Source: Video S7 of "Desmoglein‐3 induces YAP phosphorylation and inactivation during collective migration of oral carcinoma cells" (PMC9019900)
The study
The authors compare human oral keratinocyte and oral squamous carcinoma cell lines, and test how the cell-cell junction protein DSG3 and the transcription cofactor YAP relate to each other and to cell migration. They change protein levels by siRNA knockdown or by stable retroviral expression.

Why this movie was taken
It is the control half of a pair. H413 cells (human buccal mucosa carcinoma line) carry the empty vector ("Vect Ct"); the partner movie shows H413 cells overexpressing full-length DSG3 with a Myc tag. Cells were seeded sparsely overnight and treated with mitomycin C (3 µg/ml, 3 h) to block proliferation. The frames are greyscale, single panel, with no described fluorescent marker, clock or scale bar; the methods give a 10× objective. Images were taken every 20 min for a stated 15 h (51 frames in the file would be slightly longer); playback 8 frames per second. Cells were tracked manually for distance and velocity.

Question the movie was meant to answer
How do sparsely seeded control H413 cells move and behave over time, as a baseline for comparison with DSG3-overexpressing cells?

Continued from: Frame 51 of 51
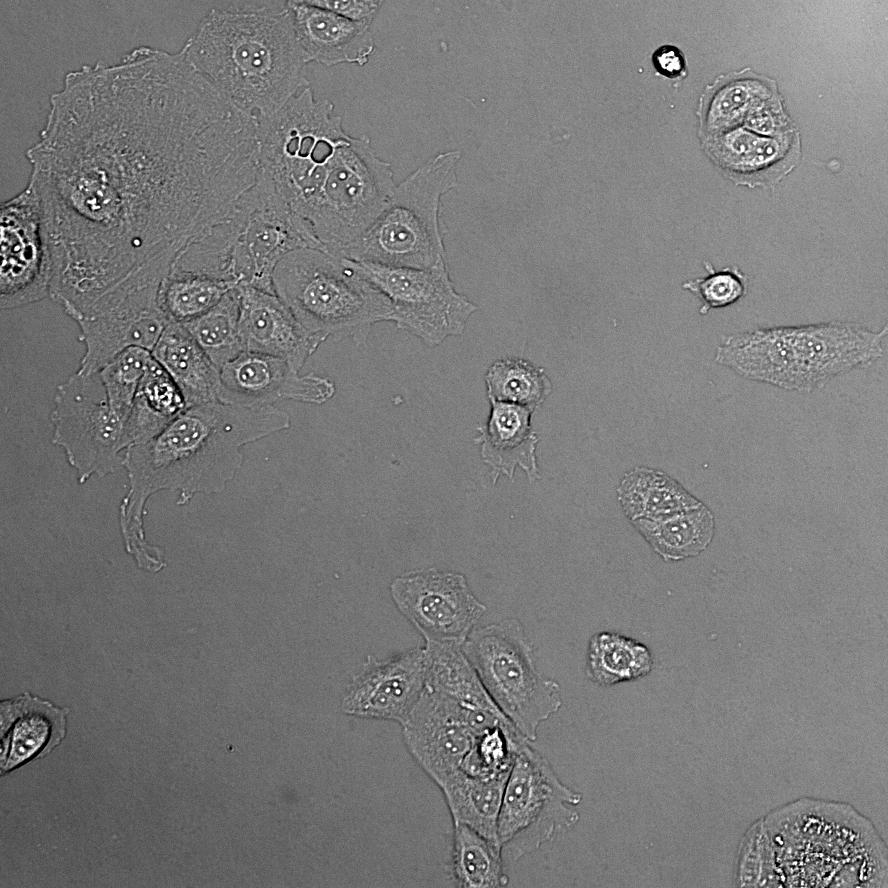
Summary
H413 cells move as adhesive epithelium: junctions hold neighbours together while lamellae and contractile tension pull at free edges. At the start most cells already sat in small islands. Despite mitomycin C, two cells divided within the first hour, and a third cleaved and had flattening daughters at the large island by about 4 h 40 min. By 3 h 20 min that island's stretched arm had snapped and recoiled, releasing a joined pair; by 8 h the island had recaptured the same pair, which then became protrusive. An interior cell rounded, showed two lobes, lost its refractility and re-formed with two small nuclei, probably after failed cytokinesis. A side cell did much the same from about 11 h 20 min and ended as a granular patch of uncertain fate, while an interior cell of the lower island condensed, probably dying. One polarised cell advanced about a cell length, trailing a tail that released at 11 h 40 min. The lower island went from compact group to chain, then spread. By 16 h 40 min by frame count, the lower island covered about 1.8 times its starting area, and the large island about 1.8 times its area after losing the arm, partly by gaining cells.

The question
Sparsely seeded control H413 cells mostly stay in contact, spread and reshape their islands, with rapid but usually unsustained protrusion. Frames 1, 4 and 11 show the arm stretching and breaking; frame 25 shows the pair recaptured; frames 39, 46 and 51 show the sisters changing direction without parting. The lone compact cell, the right-hand free pair and the cluster of four end almost where they began. Against this, a pair that entered the field early crossed more than a cell length of bare substrate in about 4 h and ended beside the large island, and the tailed cell kept one direction for hours, so behaviour varies between cells. The movie answers the question clearly for behaviour and partly for movement: the stage drifted during the first hour, spreading shifts cell centres, and this is one field. It cannot show what DSG3 overexpression does.

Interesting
First, division continues after mitomycin C, and not every division finishes (frames 2–4, 11–34, 34–46). Three normal divisions are certain; the interior cell's two nuclei make failed cytokinesis the favoured reading, while the side cell's fate is open. A division also occurs in the companion DSG3 movie, so escape from the block is not peculiar to the control. Histone-H2B imaging with EdU and cleaved-caspase reporters would separate late escape, failed mitosis and death.

Second, the sisters' junction persists while the leading cell changes (frames 46–51). Contact may couple the cells without fixing polarity. I am confident of the reversal in this pair, but not that it is general. Imaging Rac activity and E-cadherin in many pairs, with DSG3 knockdown, would test this.

Third, vacuoles are dynamic: the very large cell's refractile-rimmed vacuole crumpled at 1 h, was smooth again 20 min later, then shrank from about 2 h to small remnants by about 5 h. In another cell, many small vacuoles became a few large ones (frames 13–51), and a very large cell in the companion scrambled-siRNA movie does the same, so this is not tied to the empty vector. These could be macropinocytic, lysosomal or engulfed compartments; fusion is probable, origin unknown. Fluorescent dextran, LAMP1 labelling and PIKfyve inhibition could distinguish them.

